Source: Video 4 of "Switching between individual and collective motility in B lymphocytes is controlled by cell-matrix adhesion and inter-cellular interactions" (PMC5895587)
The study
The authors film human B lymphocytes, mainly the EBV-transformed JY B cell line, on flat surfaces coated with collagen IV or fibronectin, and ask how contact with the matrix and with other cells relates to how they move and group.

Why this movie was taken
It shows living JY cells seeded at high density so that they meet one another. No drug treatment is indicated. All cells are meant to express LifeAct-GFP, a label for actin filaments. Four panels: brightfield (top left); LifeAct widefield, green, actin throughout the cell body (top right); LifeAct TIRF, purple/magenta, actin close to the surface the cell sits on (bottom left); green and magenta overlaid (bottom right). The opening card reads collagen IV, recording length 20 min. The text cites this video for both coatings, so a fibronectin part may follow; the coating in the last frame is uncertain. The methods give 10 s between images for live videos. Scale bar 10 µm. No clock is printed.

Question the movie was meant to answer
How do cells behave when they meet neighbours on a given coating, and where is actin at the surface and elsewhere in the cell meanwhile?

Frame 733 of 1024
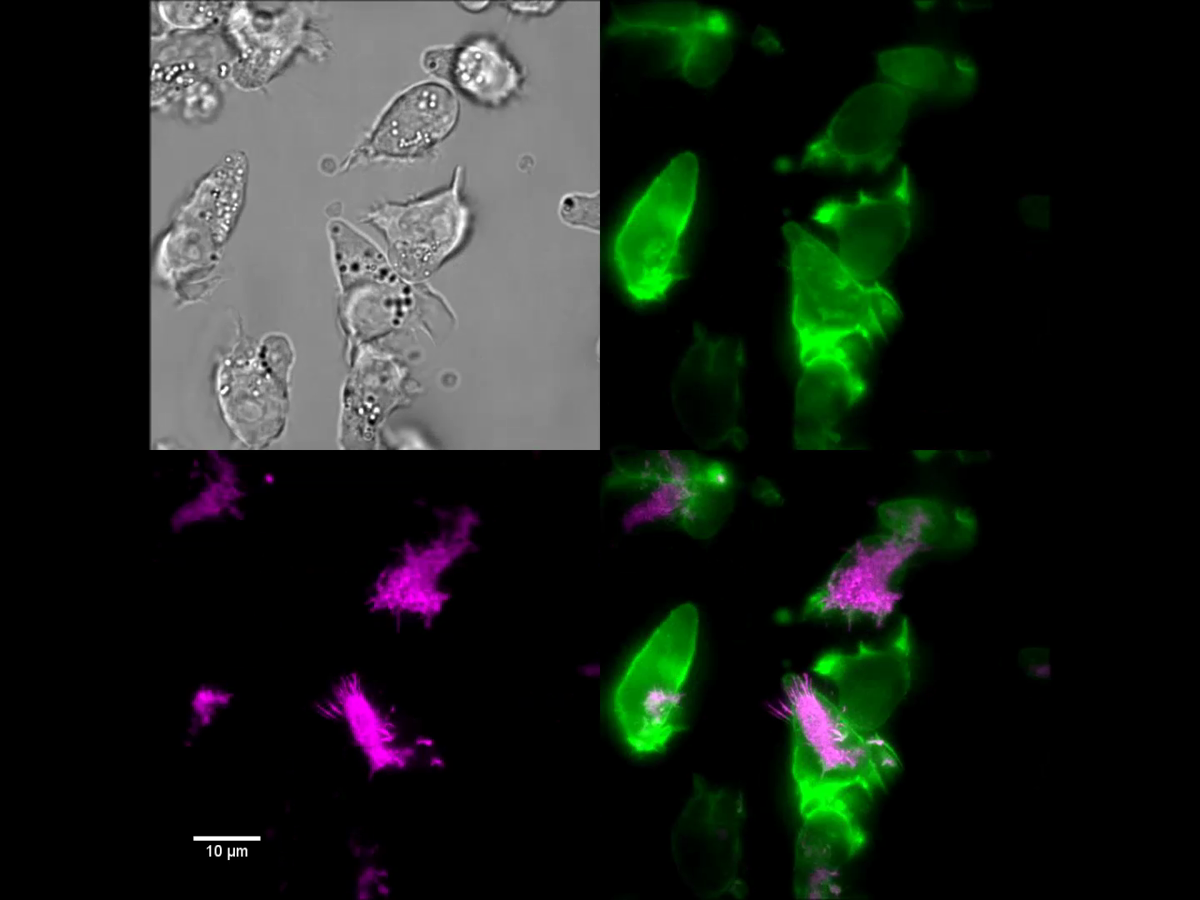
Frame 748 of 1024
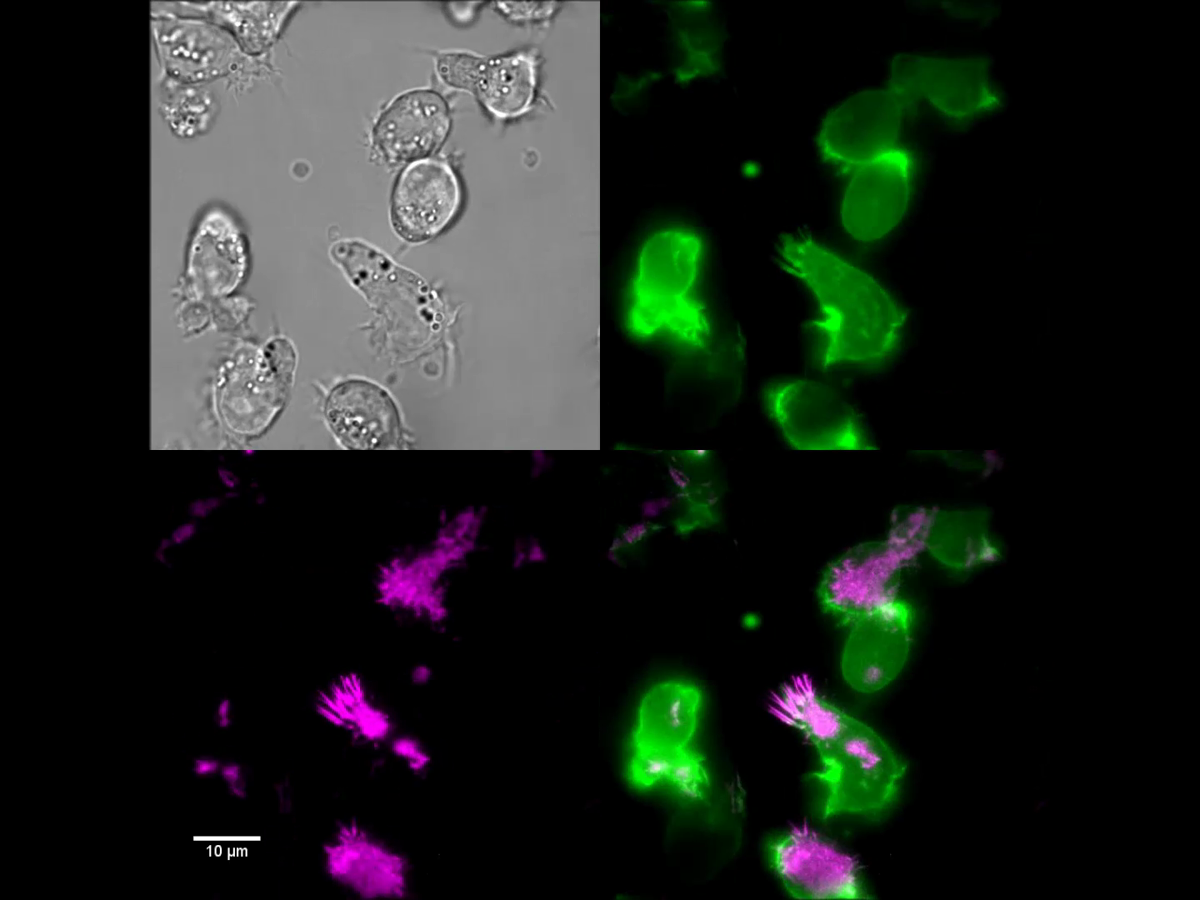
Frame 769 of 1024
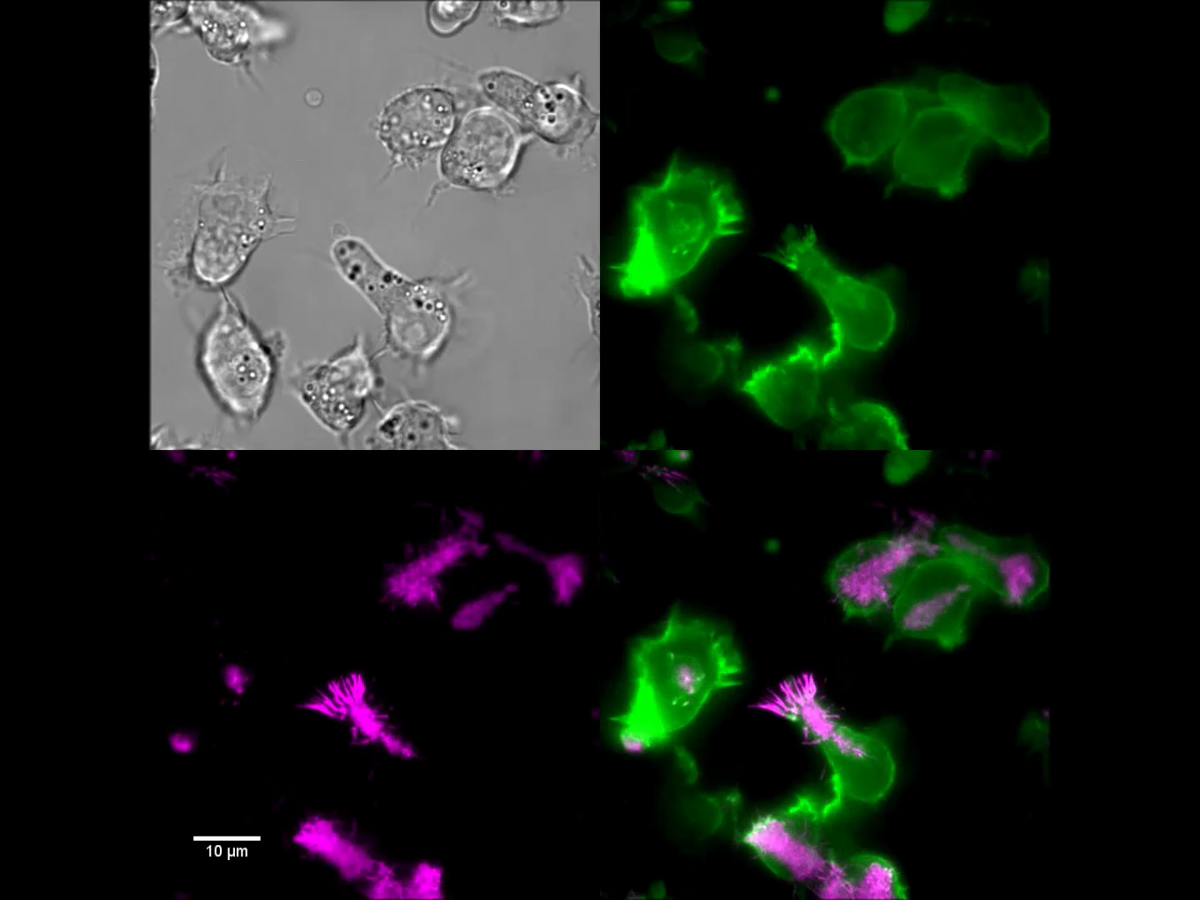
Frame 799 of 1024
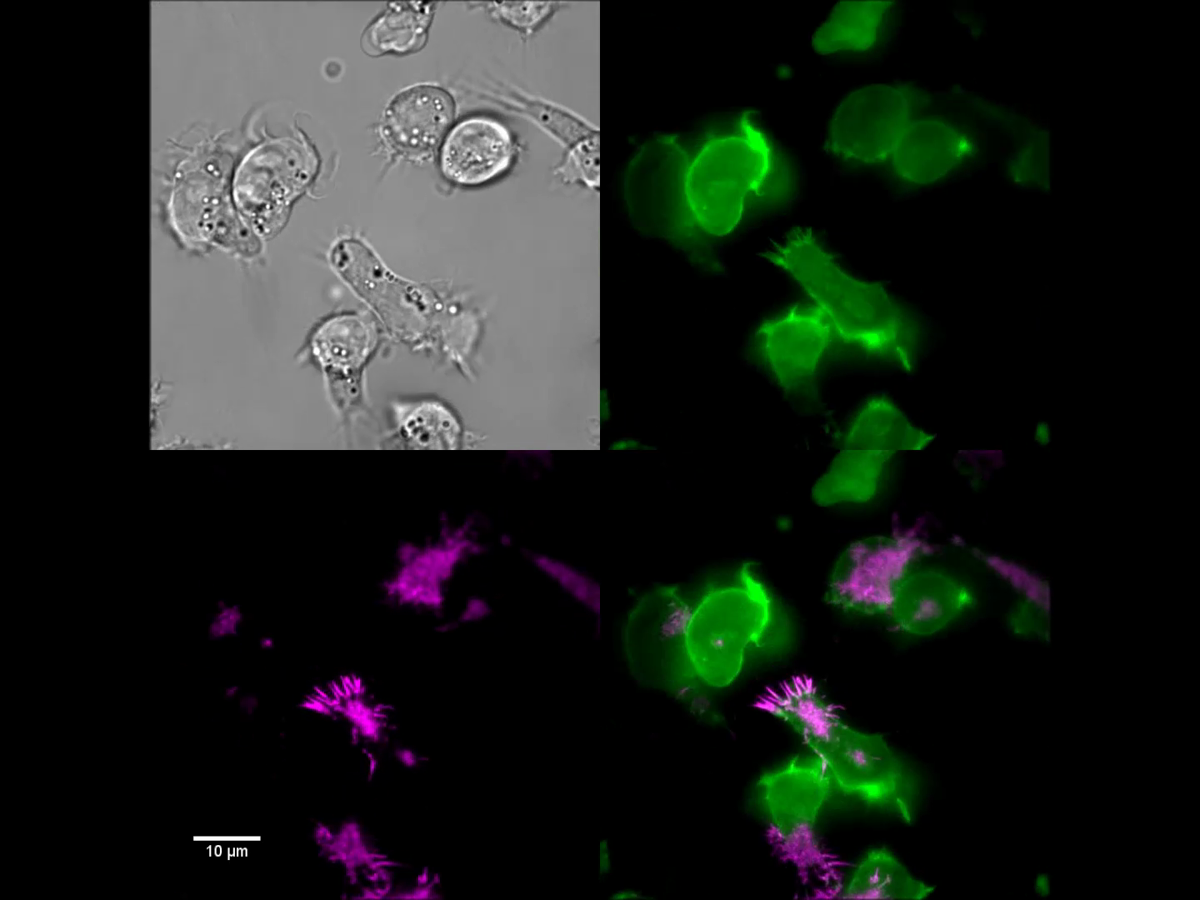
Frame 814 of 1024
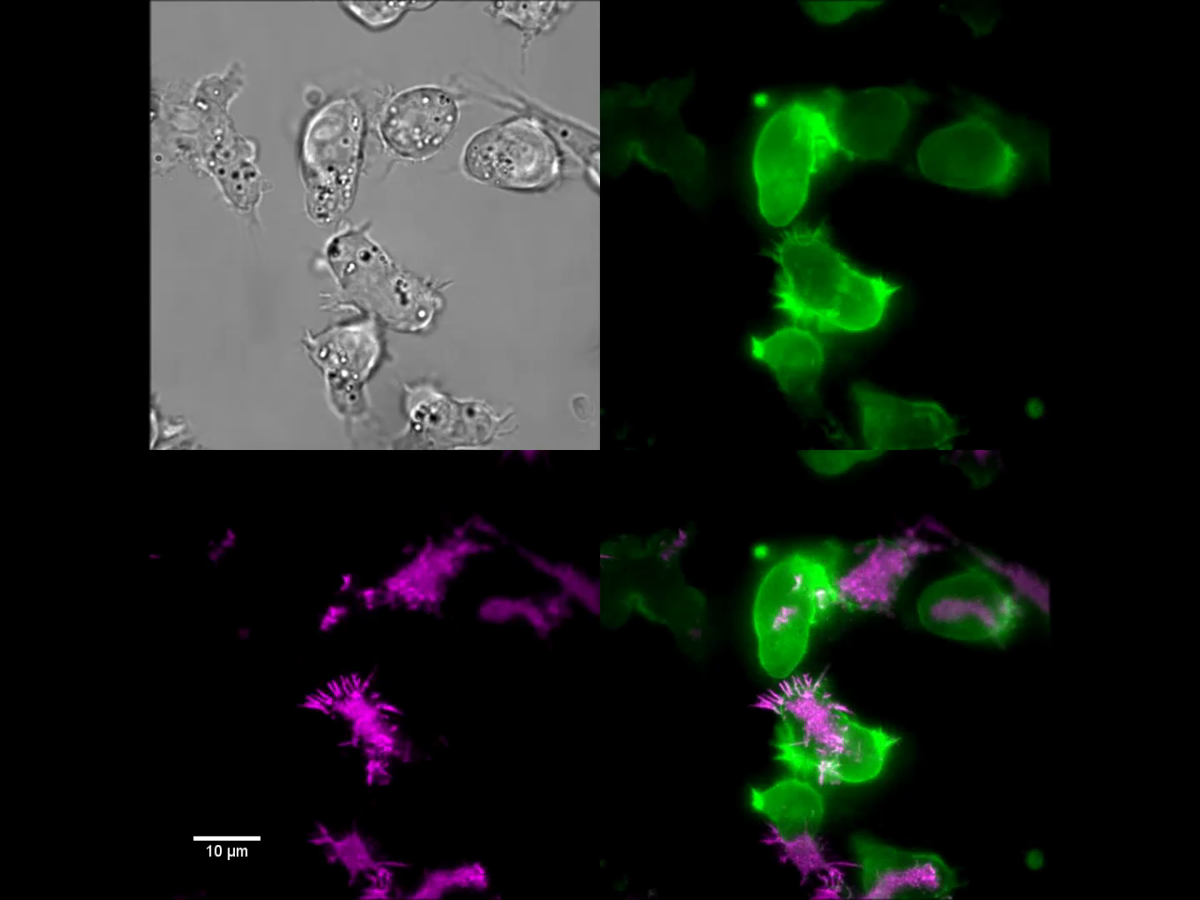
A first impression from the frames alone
Fan of parallel TIRF actin fibres is lost at one pole and re-forms at the other when polarity flips. Seen: several roughly parallel, thick TIRF fibres mark one end in 731–848. In 868–877 that end is an actin-rich contact and the fan is gone. In 895–936 a new set of fibres splays from the opposite end. Inference: the fan is a feature of whichever end is the current rear, so it may be a reversible polarity module (adhesion-held retraction fibres or contractile bundles) rather than leftover membrane from one withdrawal. The notes describe the first fan and later rear fibres but do not link them as a pole switch.

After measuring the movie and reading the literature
Cell's actin anchors outlast its change of direction
In one human B-line cell on fibronectin, a fan of actin fibres at the glass held its place for several minutes while the cell body swung round it, was mostly lost when the cell spread over it, and a second, smaller set then appeared on the other side as that edge pulled back.

One cell, one event: that is the size of this result. On fibronectin the central B-line cell carries a fan of actin fibres at the glass. The first reader said the fan is lost at one pole and re-forms at the other when polarity flips. The loss and the second set are there. The word flip, and the idea that the fan simply marks the current rear, are not well supported.

The movie gives 121 distinct images at about 10 s. The first fan fills in at 20-110 s on the north-west side and covers about 21 um2. Most tips then hold within about 1 um for five minutes, and on the west they reach past the visible cell edge. Measured against a separate early reference, the fan pattern is still recognisable at 450 s (0.75) and gone by 550 s. Over that time the body swings from south-east through south-west, and reaches north by about 640-760 s. So the fan stays in place while the body rotates around it, and ends up on a flank. It is lost when the cell spreads over the area at 510-560 s, except for one western fibre. The opposite edge spreads, withdraws by 620 s, and exposes fibres that were not there before. These brighten for about 140 s, from 3 to 12 um2. A stationary neighbour is steady, so focus and gain are not the cause.

The best account is retraction-type fibres held by the substrate, exposed by withdrawal and overwritten by re-spreading. Three results limit it. The second set brightens and partly extends, so actin is assembling. Fibre share of the footprint is lower with ROCK inhibitor (0.11 against 0.30), so contractility may contribute; single fields and unknown display scaling make this weak. In Video 2 a second cell keeps its bundles mostly in place, but their left end wanders and the front could not be measured. Adhesion, membrane and myosin were not labelled, so mechanism is untested. Two other fibre-bearing cells in the field showed no switch and no clear turn.

The source paper reports matrix-attached filaments at the uropod and shows a still in Supplementary Fig S2; Fig 3E appears to show this cell later. Advance-and-retract histories of adhesive fibres are known in fibroblasts (PMC4167701). What remains new is the time order in a turning lymphocyte. Other turning cells, with paxillin, myosin and membrane labels, would decide it.

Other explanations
1) Module that always marks the current rear (first reader). About 13%. For: most fibre area moves from NW to SE after the body swings N. Against: the fan stays put while the body rotates about 95 deg; one fibre persists to about 780 s.

2) Contractile, ROCK-dependent bundles. About 14%, raised after the new test. For: fibre share of TIRF footprint 0.30 untreated fibronectin (25 images) against 0.11 with Y27632 (18 images), fibre pixels 3442 against 2297. Against: thick radiating fibres are still visible under Y27632. Weak either way: one field each, display scaling unknown, larger footprint dilutes the share.

3) Outward-growing filopodia or spreading spikes as the whole account. About 10%. For: SE side spread with fingers at 510-590 s before withdrawing; some tips extend later; fibre share is also low with the Arp2/3 inhibitor CK869 (0.04, 15 images). Against: most first-fan tips hold place for 5 min and sit on a withdrawn edge.

4) Cell below, focus or gain. About 3%. Against: continuity of the cell and the steady control cell.

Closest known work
Nearest: PMC5895587 (source, opened). Same: filamentous TIRF actin at the rear on fibronectin (text, Fig S2). Left as new: time order in one turning cell, that is, fan held in place during the rotation, lost on re-spreading, second set exposed on the newly withdrawn side.
PMC4167701 (abstract and passages opened): in fibroblasts on fibronectin, filopodia shaft adhesions are overrun by the lamellipodium and mature when it cycles between advance and retraction. Same kind of advance/retract history; differs in cell, leading edge, integrin label, no turn.
PMC7153896 (passages opened): cells on microlanes repolarise to the opposite end, LifeAct; no rear fibre fan in the passages read.
PMC2808253 and PMC10397319 (search abstracts only): T-cell uropod stability through Rho/ROCK; migrasomes on retraction fibres.
Eight searches of open titles and abstracts found none following a lymphocyte's rear fibres through a turn.

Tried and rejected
First whole-cell segmentation merged with neighbours; a watershed version worked for most images.
Angular fibre counts: SE sector contaminated by other TIRF patches before about 400 s and by spreading.
First correlation used a reference overlapping its own late points; replaced by a separate 100-200 s reference.
My earlier statement that the ROCK inhibitor argues against contractile bundles is withdrawn: the count in a check goes the other way.
Return of the old fan after 950 s (0.36-0.50): not claimed, within the shifted-pattern range.
Video 2 front angle: segmentation failed. Video 1: too low in magnification.
Matrix comparison: fibre share 0.07 on collagen IV (24 images) against 0.30 on fibronectin (25 images) in this movie; one field each, display scaling not known to match.
Global focus/gain, bleaching, and the cell below: rejected.

